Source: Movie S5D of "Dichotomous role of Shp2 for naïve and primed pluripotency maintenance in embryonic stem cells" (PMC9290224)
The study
The authors ask what the tyrosine phosphatase Shp2 does in mouse embryonic stem cells (ESCs) in the naïve and primed states of pluripotency, using Shp2 knockdown and a chemical inhibitor, iShp2 (RMC-4550).

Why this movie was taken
It is one of a set filming Oct4-ΔPE-GFP/ΔDE-RFP mouse ESCs in different media. GFP (green) reports activity of the Oct4 (Pou5f1) distal enhancer, used as a naïve marker; RFP (red) reports the proximal enhancer, used as a primed marker. The starting cells are described as intermediate, expressing both; overlap looks yellow to orange. Here the medium contains bFGF and Activin (label bFGF/ActivinA), the primed culture condition, without iShp2; a companion movie adds iShp2. Single panel, merged fluorescence, live-cell imager, one image per hour. The printed clock runs from 0 h to 47 h in the usable frames. Scale bar 500 µm.

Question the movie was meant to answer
How do the green and red signals, and the cells carrying them, behave over time in bFGF/Activin medium?

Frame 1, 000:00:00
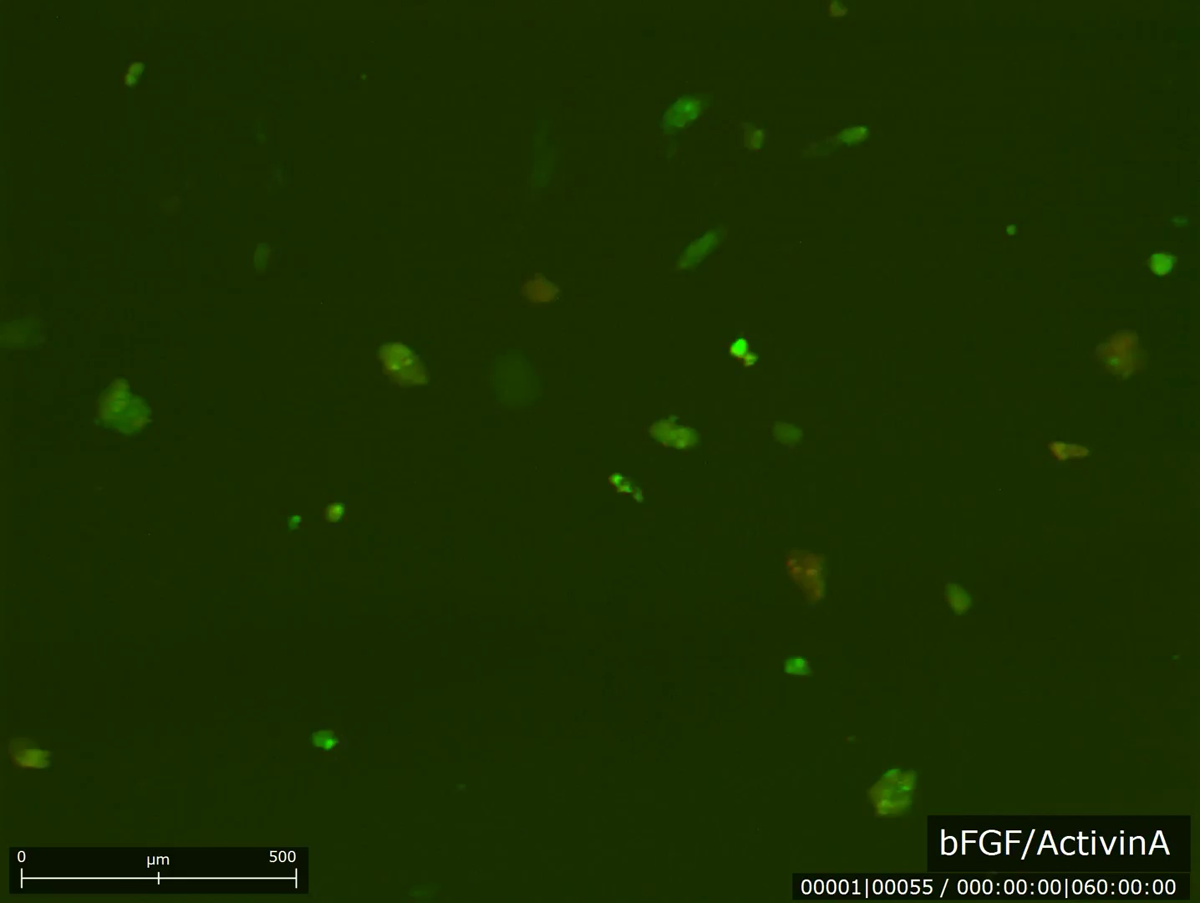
These mouse ESCs carry two readouts of how they transcribe Oct4: GFP reports the distal enhancer, favoured in naïve cells, and RFP the proximal enhancer, favoured in primed, post-implantation-like cells. Both states express Oct4, so a shift between reporters would mark a change in the regulatory network rather than simple loss of pluripotency. In other work, bFGF acts through its receptors, with Shp2 helping to relay the signal to Ras–ERK, while Activin acts through Smad2/3; together they dismantle the naïve network and sustain the primed one. Shp2 is uninhibited here, so this movie shows how intermediate cells respond when that relay is intact.

At time zero the population is sparse and mixed. Most colonies are compact islands under about 100 µm across, probably a few to a few tens of cells. Many carry GFP, several combine it with RFP, and a few lean towards RFP, so the two enhancers are not equally active in every colony. Small, rounded, intensely GFP-positive cells or clumps could be strongly naïve, freshly attached or dying; one frame cannot tell. Both proteins are probably stable enough to outlast enhancer shutdown by hours, and a raised background hides weak GFP, so the reporters will lag behind the cells' decisions.

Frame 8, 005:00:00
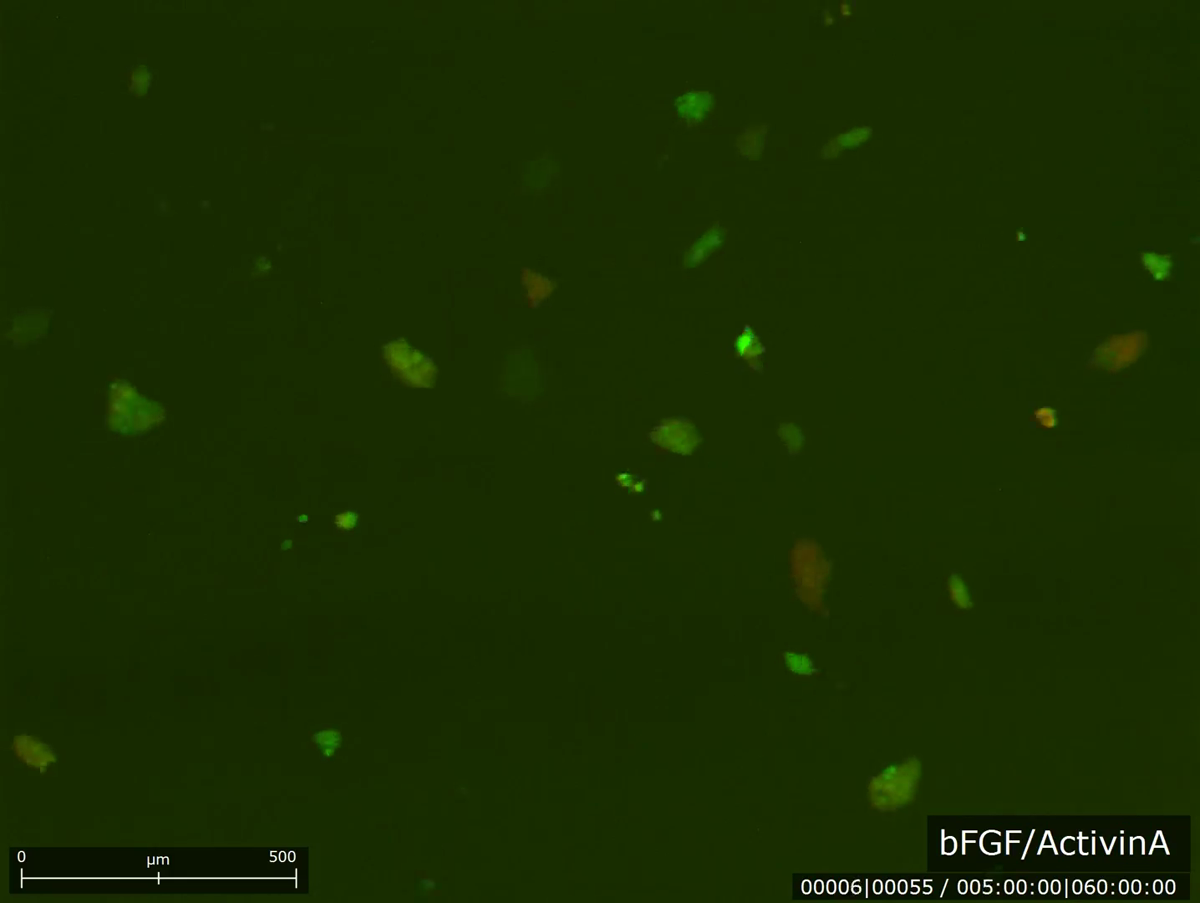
The colonies are remodelling their shape and adhesion while Oct4 enhancer output has only begun to shift. Over five hours several islands become smoother or more angular, and one RFP-leaning colony lengthens as the bright spots within it fade. This probably reflects cells spreading on the substrate and tightening contacts, through actin and integrin changes that can act faster than reporter proteins turn over.

The small, bright GFP-positive clusters now separate into different fates. One keeps its intense cell while a dimmer part spreads beside it, so that cluster contains attached, probably living cells. Another breaks into small bodies that move apart, which suits fragmentation or dying cells, though detachment and migration are possible. A small RFP/GFP double-positive cell or clump rounds up and shifts by several tens of micrometres.

Most colonies stay on their own side of the GFP/RFP range, but RFP already edges up: summed over the colonies it gains about a fifth, against roughly 5% for GFP. The lengthening RFP-leaning colony leads, gaining RFP while losing about a fifth of its GFP. That fits early proximal-enhancer activity, and stable GFP could still mask distal-enhancer shutdown.

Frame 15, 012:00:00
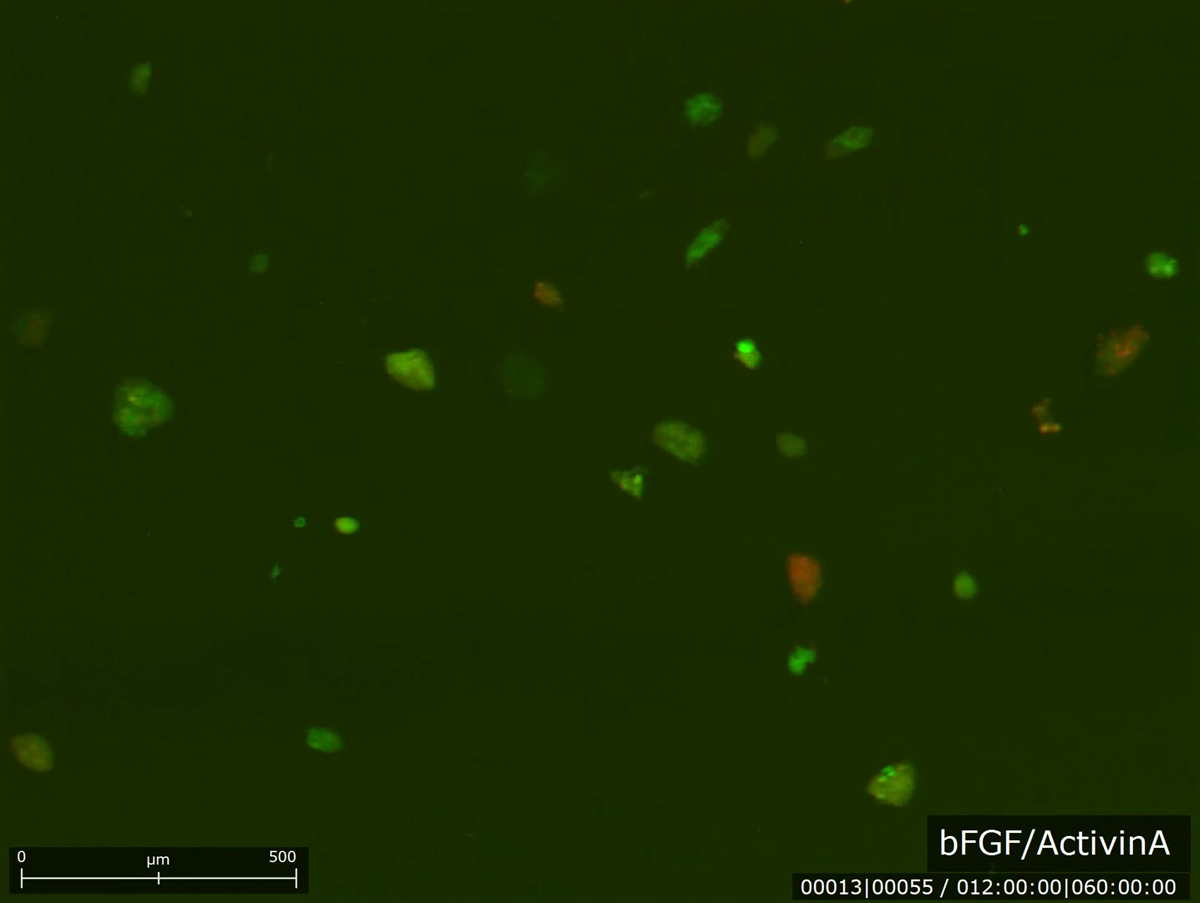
RFP is accumulating in the mixed colonies while they rearrange their contacts, and most GFP-positive islands keep their distal-enhancer signal. The RFP-leaning colony draws in from about 140 to 105 µm, and its brightening is steepest in the last hours. Contraction explains only part of that: its total RFP climbs steadily by about two thirds between 5 and 12 h, even while the colony is still broad, and its GFP stays flat. Net RFP production, probably from the proximal enhancer, therefore outpaces loss. Summed over all colonies RFP rises by about a third, against about a tenth for GFP, so this is not one colony's peculiarity. Actomyosin tension and cadherin contacts probably drive the compaction.

The scattered GFP-positive bodies I took as likely fragmenting gather by about 7 h, and by 12 h they form a dimmer, spread, angular group, so migrating, adhering living cells now seem likelier than dying ones. The intensely GFP-positive cluster looks split in two near 8–9 h, then compacts again; division or rearrangement would both fit. The small double-positive clump separates into bodies that move apart, then closer, without settling whether it divided or fragmented.

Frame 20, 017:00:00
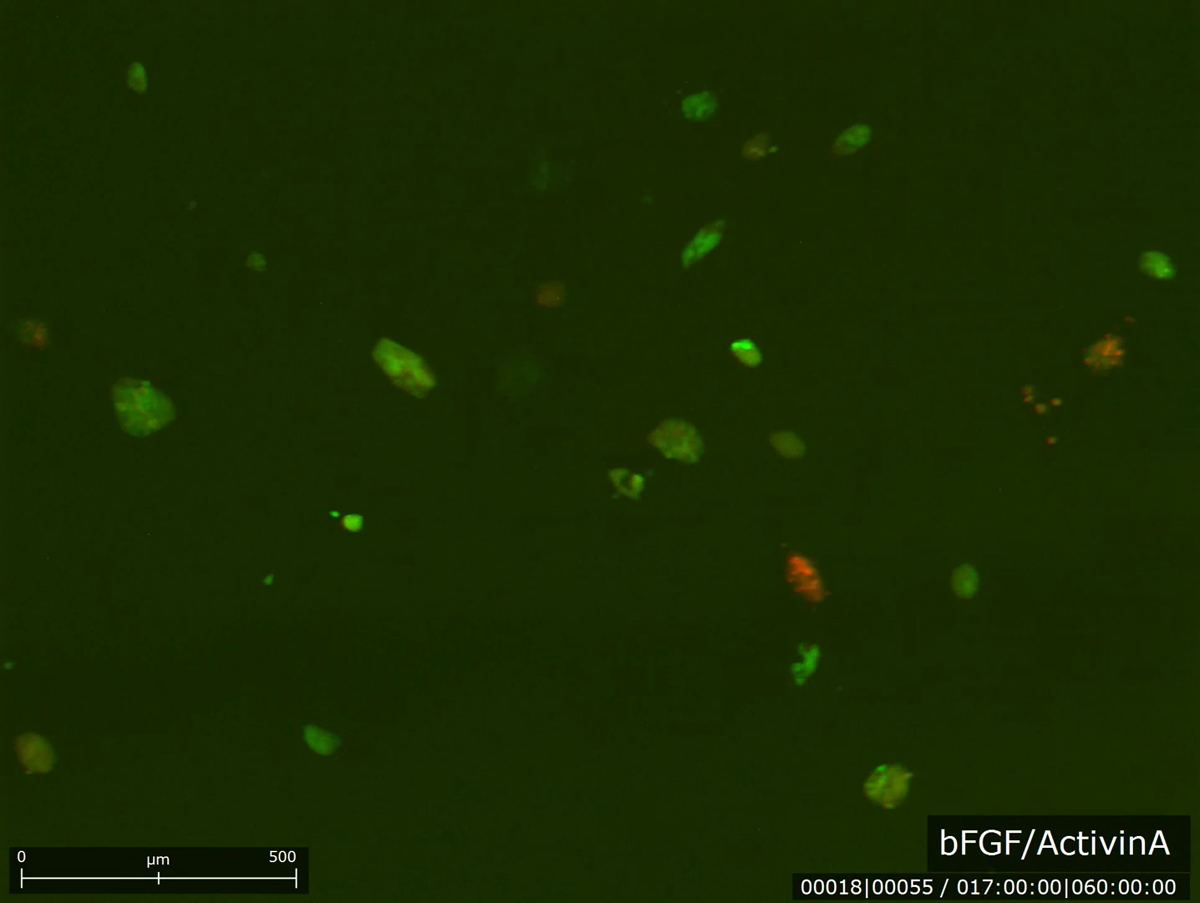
The RFP-carrying cells are now losing cohesion, while most GFP-positive colonies stay intact. The strongly RFP-leaning colony keeps its length of roughly 105–110 µm, but from about 14 h its smooth signal breaks into bright bodies and small fragments appear at its edge. Its total RFP still climbs by nearly a fifth, so the cells keep accumulating the protein as they come apart, which cell rounding alone would not do. The rounding could mean mitosis, loosening contacts or early death. A second RFP/GFP colony also becomes spotted and stops gaining RFP after about 14 h, and the double-positive clump scatters into several small bodies over about 100 µm, which makes fragmentation or death likelier, though migration remains possible. A small RFP-leaning colony dims. Summed over the colonies, the earlier RFP rise has nearly levelled off.

Among GFP-positive colonies, one lengthens from about 110 to 140 µm while its total GFP rises by about a quarter, so it spreads and also adds reporter, through growth or distal-enhancer activity. The gathered, angular group opens around a central gap but stays together, supporting adhesive, living cells. GFP persists in most colonies.

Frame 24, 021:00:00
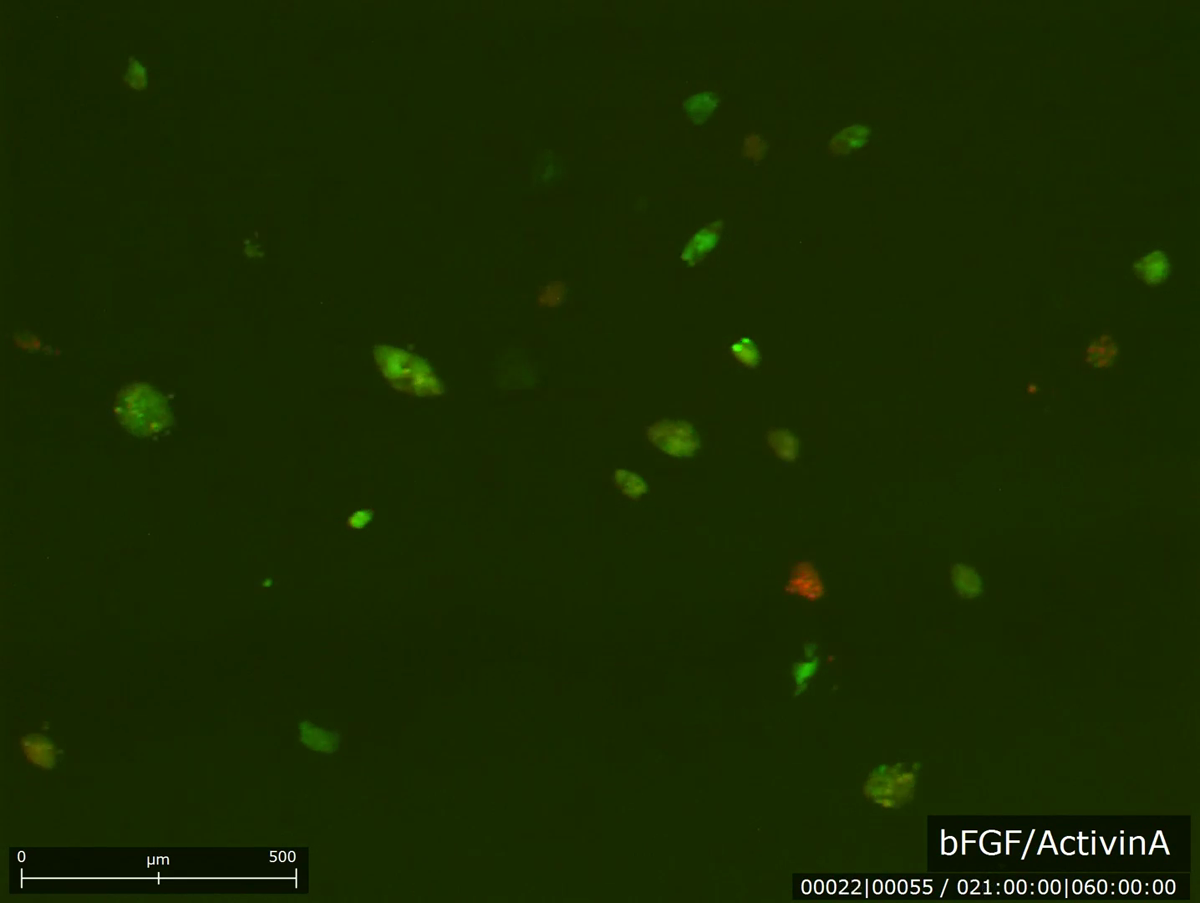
The colonies are diverging: some cells consolidate through adhesion while others shed material or disappear, and RFP-carrying cells are the main losers. The open, angular GFP-positive group closes its gap by 21 h and becomes a compact island, strengthening the case for living cells that pull together, probably through cadherin contacts and actomyosin tension. A second, smaller intensely GFP-positive cluster takes in a neighbouring GFP-positive speck, which touches it from about 18 h and is no longer separate at 21 h. The scattered double-positive bodies dwindle from several to one, making death and detachment likelier than migration. The nearby spotted RFP/GFP colony loses more than half of both reporters, fitting cell loss.

The strongly RFP-leaning colony shortens to roughly 80 µm and becomes angular but holds together. Its total RFP peaks near 18 h and has fallen by about a fifth at 21 h, so it now loses material faster than it makes reporter. Several larger GFP-positive colonies become spotted, and two or three develop small bodies at their margins; rounding, division or death could contribute. One small mixed colony loses its bright GFP spots and now leans towards RFP without gaining any, so losing those cells explains it better than switching. GFP persists in most colonies.

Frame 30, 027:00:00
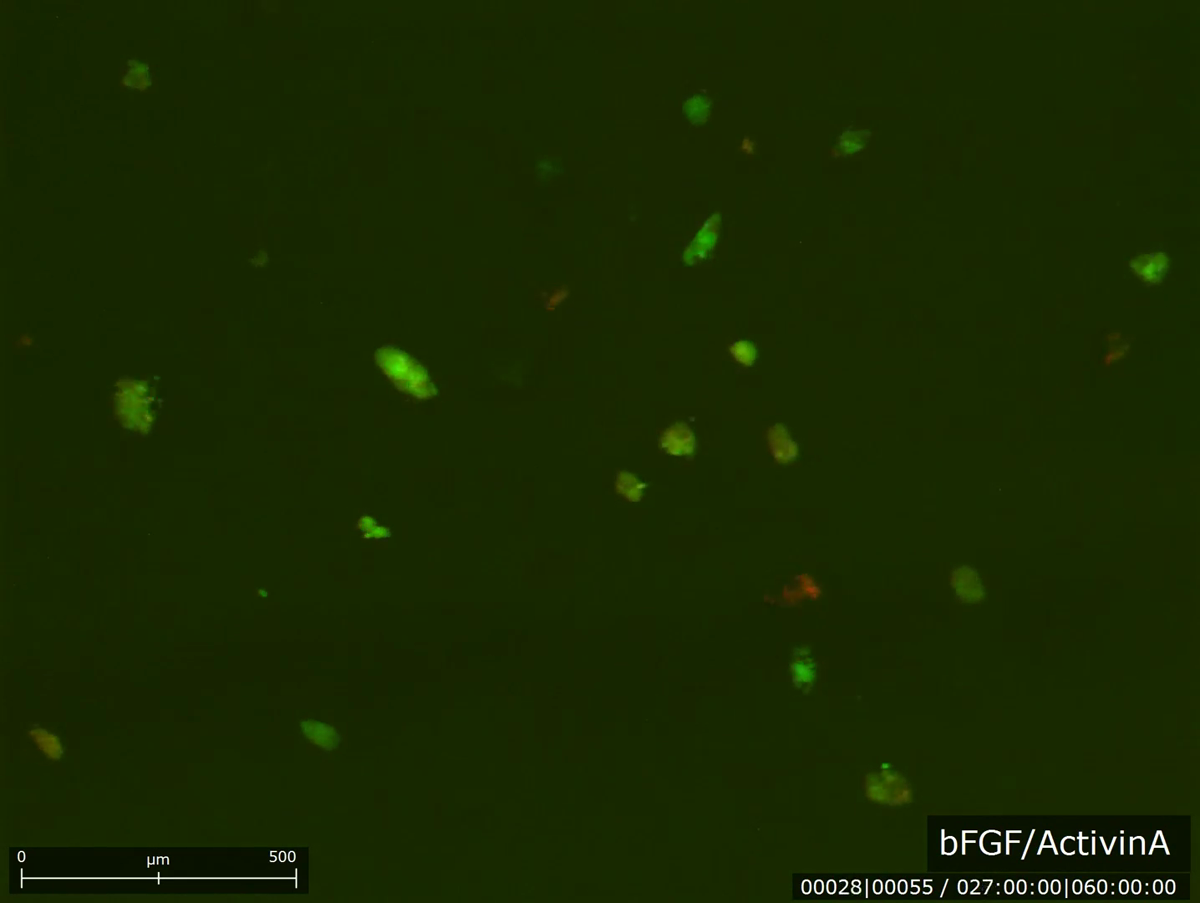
The RFP-leaning cells are now being lost or scattered, while most GFP-positive islands persist, so unequal survival or adhesion dominates the changing balance. The strongly RFP-leaning colony comes apart, its material spreading from about 80 to 105 µm as its total RFP falls by more than half, so its earlier contraction was only temporary. Two small RFP-leaning colonies shrink to a speck and a thin streak, another dims into an irregular remnant, and the last scattered double-positive body vanishes after 24 h. Shrinkage fits death and detachment better than reporter decay or bleaching alone, but death is not directly shown.

GFP-positive colonies vary. The largest elongated one smooths, compacts by about 15% in area and brightens. Its total GFP rises by a similar amount while its RFP falls, so compaction is only part of it; distal-enhancer output probably continues. A small mixed colony instead gains both reporters by about a third as it enlarges, suggesting growth with both enhancers active. The smaller intensely GFP-positive cluster opens into lobes after 25 h, through division, rearrangement or early break-up. The capped cluster seen earlier loses its bright GFP caps by 23 h yet stays intact, suggesting those cells were shed or integrated. A large round colony becomes ragged.

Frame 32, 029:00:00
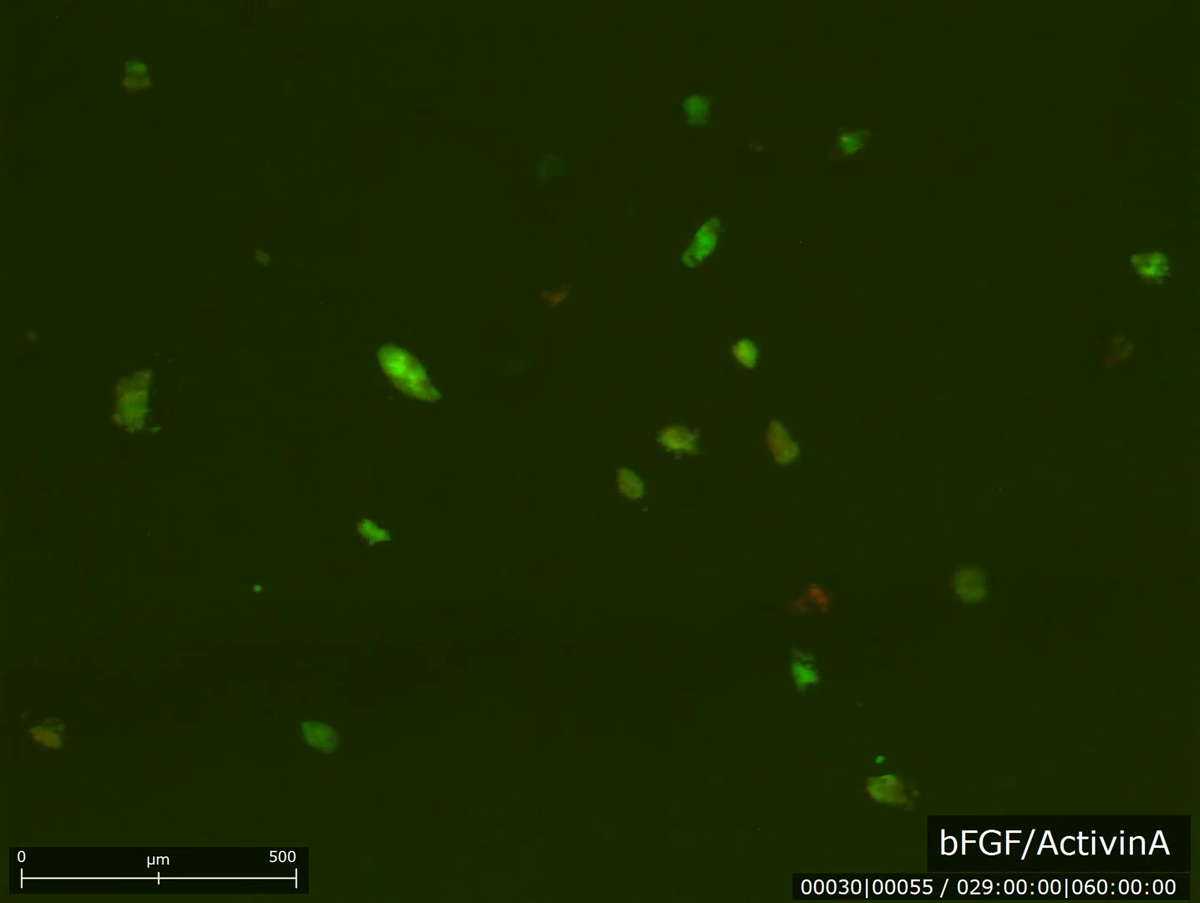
The colonies are sorting cohesive cells from weakly attached ones, without a visible enhancer switch. The strongly RFP-leaning colony narrows from about 105 to 80 µm as its trailing fragments fade. Its total RFP falls by a further third, so it is losing material rather than simply contracting, which would conserve the total. The small RFP-leaning speck almost vanishes and another remnant fades, extending the loss of RFP-leaning cells, although reporter decay could contribute.

The smaller intensely GFP-positive cluster stays lobed through 29 h, though the cleft between its lobes becomes shallower, so its cells remain joined and wholesale break-up looks less likely. A small colony elsewhere, the formerly angular group, loses a bright GFP-positive projection stepwise and becomes a smooth oval, leaving only a speck nearby, so it probably sheds or retracts a cell. The large ragged colony becomes angular and loses GFP-bright marginal spots, while a mixed colony turns ragged and dims. Falling GFP in such colonies therefore cannot by itself be read as distal-enhancer shutdown.

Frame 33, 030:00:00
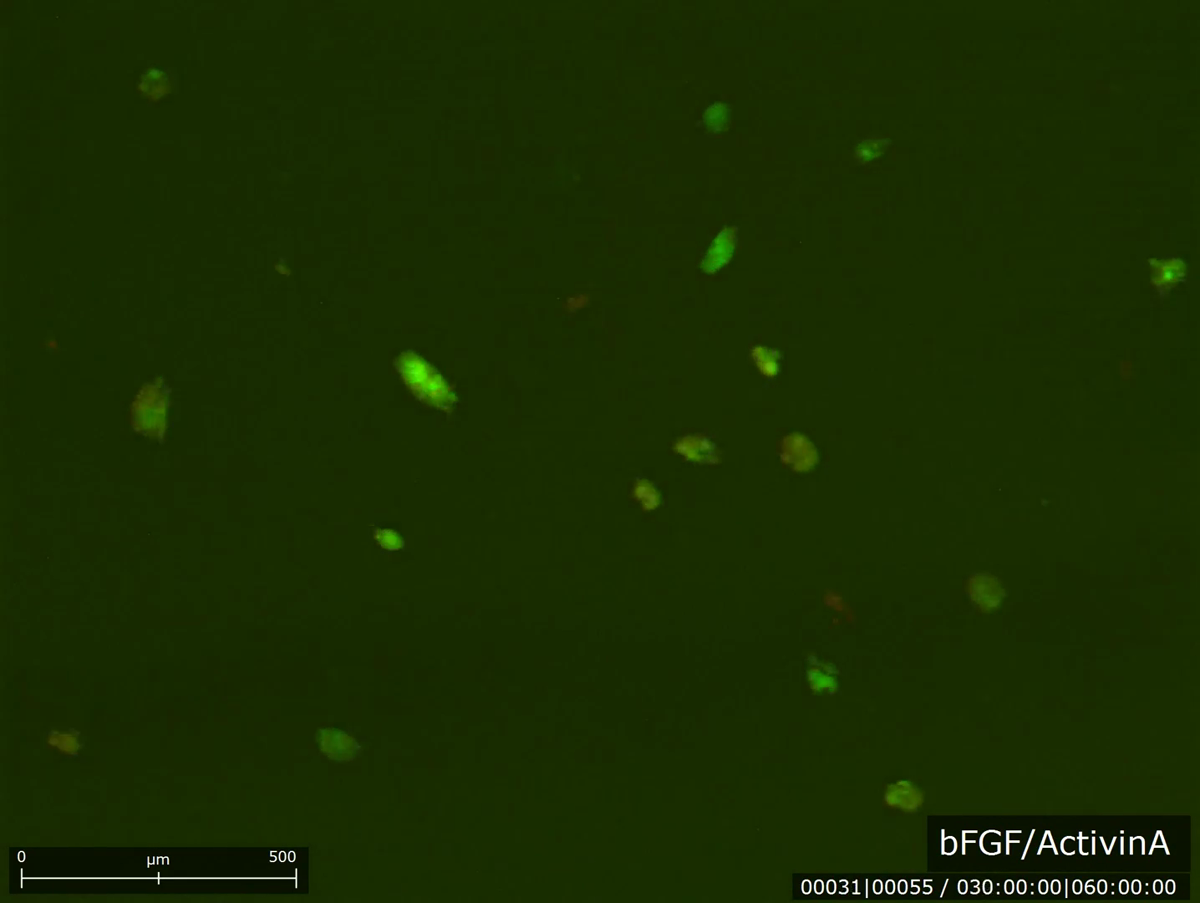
Loosely attached cells and debris disappear abruptly here, while cohesive colonies stay attached and reshape. The colonies all move together by about 35 µm, so this is not migration, and the background, which had been sinking for hours, returns to its starting level; fresh medium or handling of the plate would explain both. Two isolated GFP-bright specks and a faint GFP-positive patch vanish in the same hour, as washing away weakly held material would predict. The strongly RFP-leaning colony also collapses to faint scraps, losing about two thirds of its remaining RFP, and two other RFP-leaning remnants fade. Surviving mixed colonies mostly keep their RFP across this hour, so a general exposure change is unlikely and detachment fits best. This sudden step should not be read as the pace of proximal-enhancer shutdown.

Among the survivors, the smaller intensely GFP-positive cluster, lobed an hour earlier, draws into one smooth oval, which favours reversible rearrangement over break-up. An elongated mixed colony rounds up while keeping both reporters. Cadherin contacts and actomyosin tension probably hold these cells together. Another mixed colony becomes lobed around a bright body, through rounding, division or rearrangement. Distal-enhancer GFP persists in most colonies.

